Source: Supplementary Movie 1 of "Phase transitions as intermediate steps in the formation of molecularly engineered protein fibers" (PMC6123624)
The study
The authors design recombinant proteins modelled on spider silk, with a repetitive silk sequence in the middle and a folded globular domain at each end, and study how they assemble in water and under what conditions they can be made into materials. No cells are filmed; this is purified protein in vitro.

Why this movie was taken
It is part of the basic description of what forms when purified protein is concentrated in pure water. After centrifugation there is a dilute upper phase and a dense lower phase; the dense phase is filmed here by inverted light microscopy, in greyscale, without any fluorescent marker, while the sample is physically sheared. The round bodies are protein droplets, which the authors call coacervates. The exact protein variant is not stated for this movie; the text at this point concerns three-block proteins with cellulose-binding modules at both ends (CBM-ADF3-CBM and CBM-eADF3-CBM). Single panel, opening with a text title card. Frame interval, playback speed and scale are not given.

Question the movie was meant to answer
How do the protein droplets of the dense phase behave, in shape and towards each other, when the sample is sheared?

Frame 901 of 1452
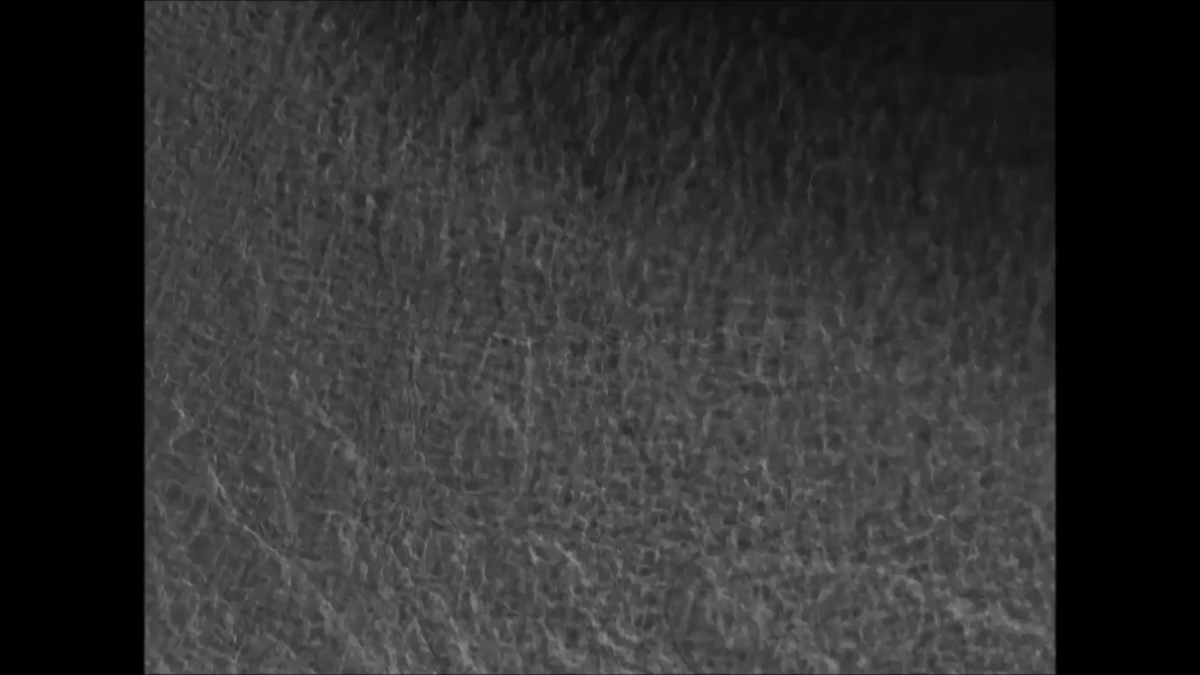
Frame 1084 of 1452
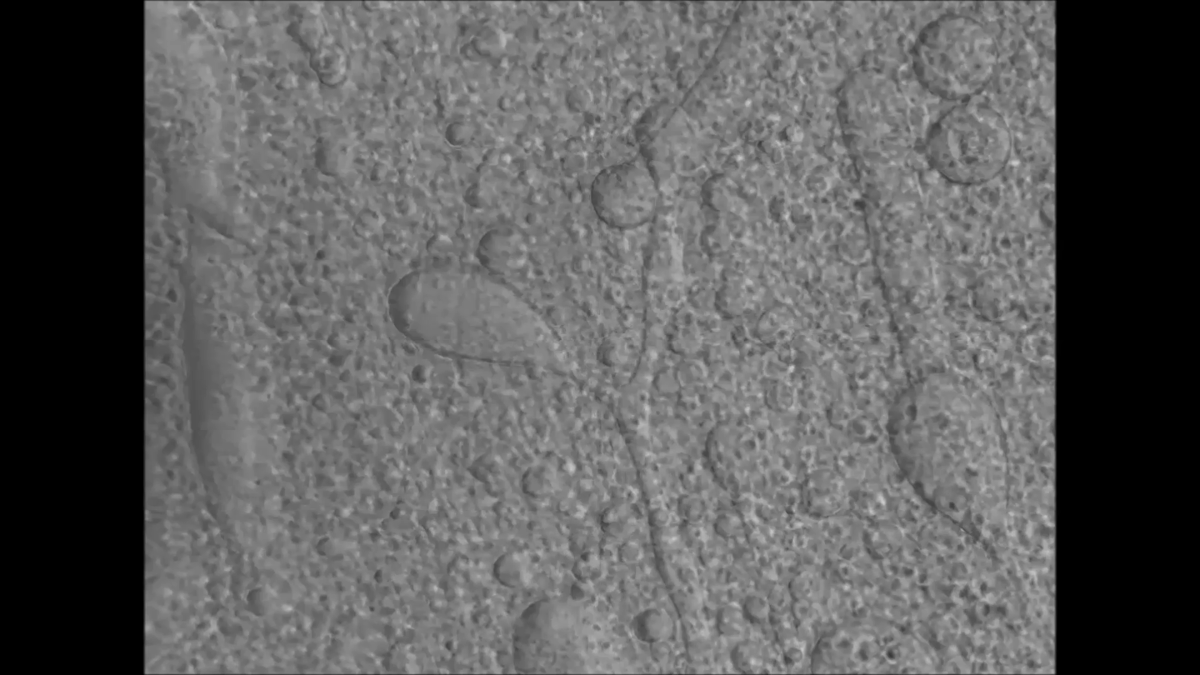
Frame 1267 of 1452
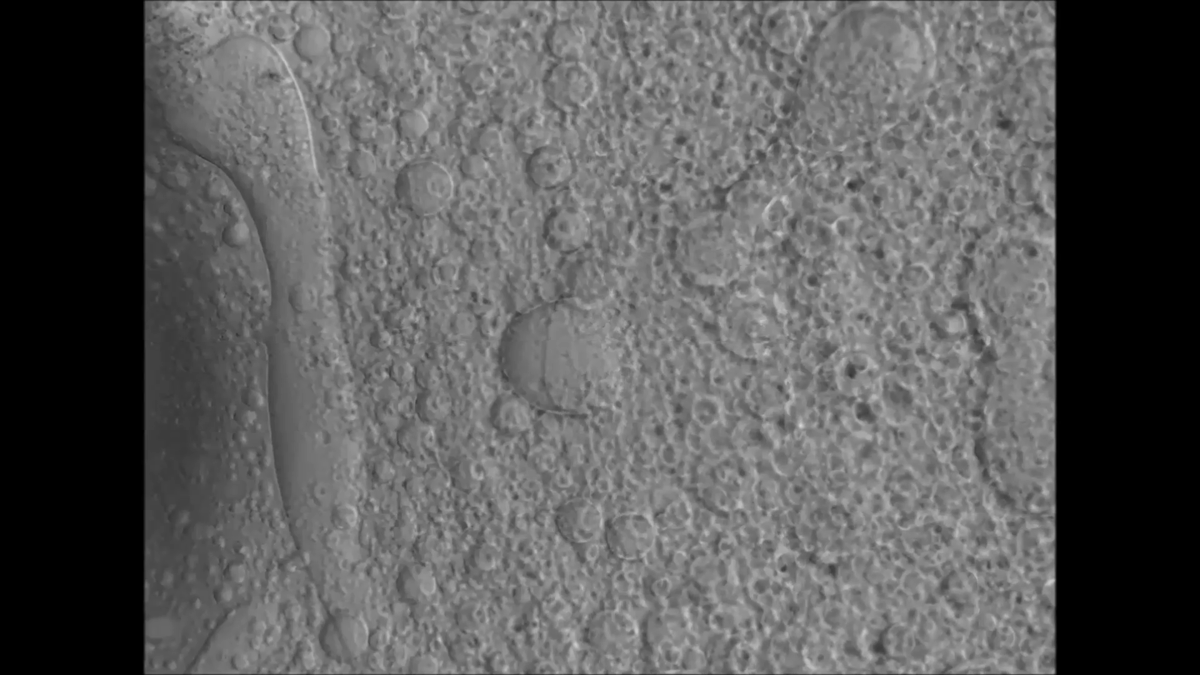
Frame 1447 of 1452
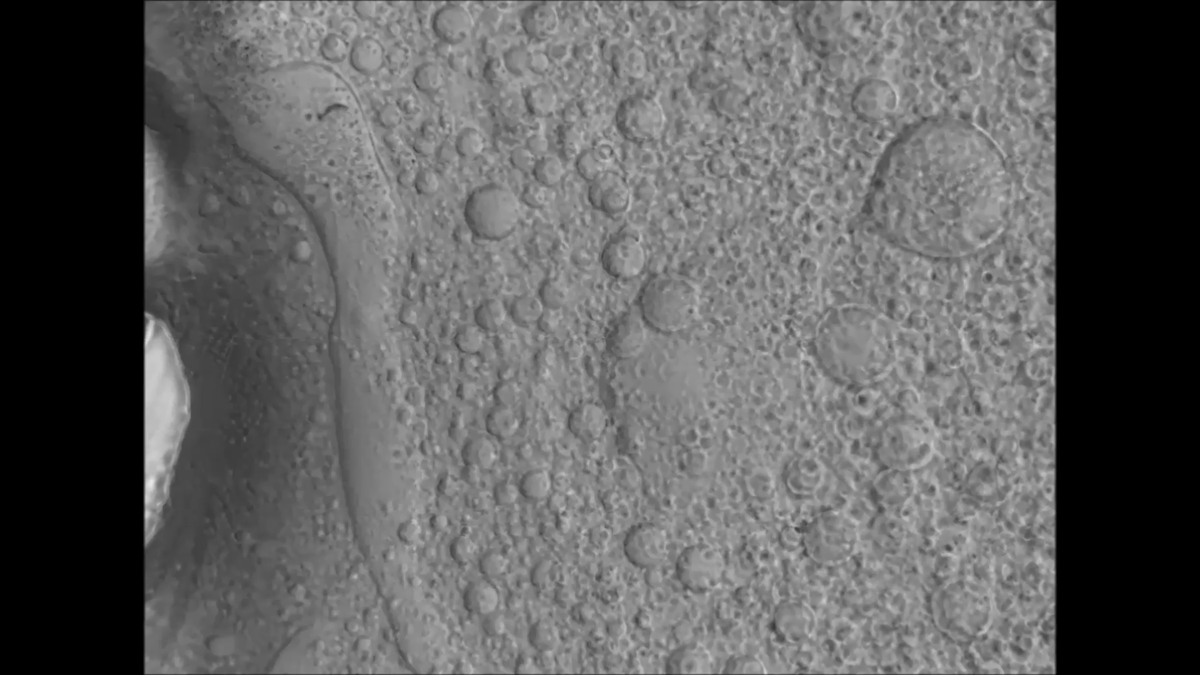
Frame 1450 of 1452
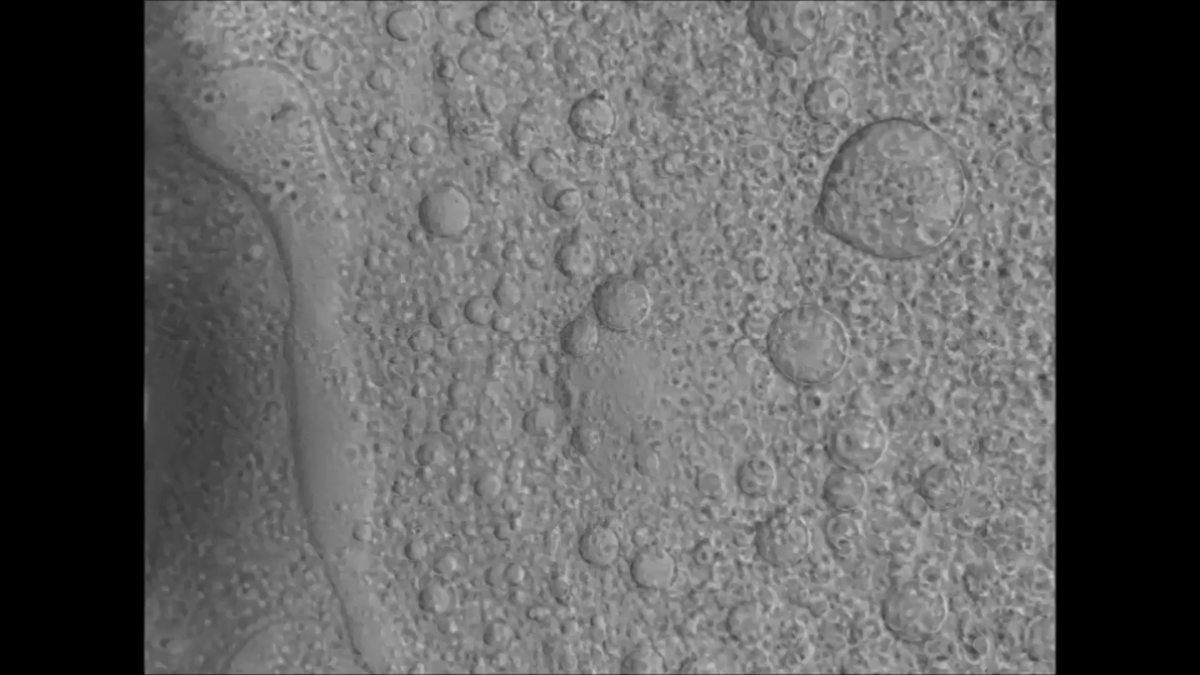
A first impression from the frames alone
The relaxing bulb keeps a sharp point after the rest of its surface has rounded. By frame 1408 the bulb is nearly round, yet the old tail root is still a distinct corner, and it remains at 1447 and 1450. In a simple viscous drop, the most sharply curved part should be erased first, so a lasting corner on a smooth sphere needs an explanation. It could be a residual tether too thin to see, a pinning point on the glass, or a patch of more elastic, partly set protein left where the silk was stretched most. The last option is a guess, but it would be a local trace of strain-induced assembly. The teardrop left of centre, from the same agitation, rounded without such a clear lasting point.

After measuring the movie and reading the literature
A silk droplet's pointed tail shrinks but lingers
After stirring, one stretched silk-protein droplet rounds up and still has a pointed tail root when the clip ends, but the point had been joined to a visible thread shortly before and was shrinking, so the likeliest reading is an unfinished relaxation rather than set silk.

Stirring with a needle pulls these silk-protein droplets into liquid threads, which gather back into bulbs. The first reader saw one bulb keep a point where its tail had been, and wondered whether silk had partly set there.

Three tests that this idea needs cannot be run: decay of the corner against a simple liquid drop (no clock or scale), a focus stack for a hidden thread or glass contact, and any readout of protein structure. What follows concerns one bulb in one clip.

The point is real. It is visible in several focal settings and in aligned averages. A cone at the tail fits better than a circle in 4 of 4 late frames, and better than cones elsewhere in 3 of 4. But at frame 1408 the body is still a teardrop, and the point had been shrinking. Its tip lay about 1.8 radii from the centre at 1348-1357 and 1.25 to 1.44 after 1408. The fall holds when all 18 frames are used (rho -0.70 to -0.87). It is not resolved within 1408-1450 (rho -0.29, p 0.53), so a late plateau stays possible. The last frame looks blunter by eye, but its fit does not agree, and it follows a jump that may be a cut or refocus.

A plain reason for the point is visible earlier. Until 1360 a thread joins the tip to a neighbouring droplet, with a tail still seen at 1381-1393. A held tip cannot blunt. Against a thread that lasts to the end, the neighbouring droplet is a plain circle by 1381, though it is smaller. The surroundings also creep unevenly, which could hold a tip; this is untested. The left teardrop, which the reader took as a contrast, carries a corner by eye for about 60 to 100 frames, but I could not fit it to compare rates.

The paper says that droplets form threads and relax to spheres or ellipsoids, and times fusion in Fig. 1, Fig. 6 and Supplementary Fig. 2. I found no lasting corner there. Its strain-induced order concerns fibres drawn in air. Slow or non-Newtonian rounding is known in other condensates and filled drops.

I judge this an unfinished relaxation of a formerly tethered teardrop, about 70 percent, with set silk about 5 percent. Time-stamped originals and focus stacks would settle it.

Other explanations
1. Thin residual thread, still pulling at 1408-1450: about 40 percent that it contributes. For: thread seen to 1360, tail to 1393. Against: none resolved later, neighbour round by 1381.
2. Residual flow or packed, yield-like surroundings holding the shape: about 40 percent that it contributes. For: measured uneven creep. Against: stress unmeasured. (1 and 2 may act together and are parts of the best explanation.)
3. Glass pinning: about 15 percent. For: the paper reports occasional adhesion (Fig. 1g). Depth of the corner unknown; not tested.
4. Partly set, strain-assembled silk at the tail root: about 5 percent. For: a late plateau is not excluded. Against: the protrusion did shrink; no optical sign; the paper's droplets fuse at about 50 mPa s, and its strain-induced order concerns fibres pulled in air.
5. Pure focus artefact: rejected; corner present in several focal settings and cone beats circle in 4 of 4 frames.

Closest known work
Nearest, opened at keyword passages: PMC8514506, condensate fusion departs from the simple viscous model in both directions because of viscoelasticity; same question of non-Newtonian rounding, but by fusion and without a tail. PMC12636018 (opened at keyword passages): particle-filled polymer drops keep non-spherical shapes at rest through solid-like content; different system, irregular shapes, no tail. PMC6123624 (source, opened): threads and relaxation, no corner. PMC10789810 (search abstract only, not opened): threshold shear stress for silk fibre formation. What is left as new is only the description of a slowly fading tail corner in one silk bulb, with its cause untested.

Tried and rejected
Polar contour by dynamic programming: locked on texture and halo. Cone fit of the left teardrop: visibly wrong, so no rate comparison; that control is by eye. Trend from 14 selected frames: replaced by all 18 frames; individual fits at 1324, 1336, 1369 and 1375 are poor or differ between seeds. Fits of the lower droplet before 1381: unstable, only the 1381 result and the images are used. Physical time and size: not obtainable. Five of the six literature searches gave nothing closer; the first gave the two papers opened.

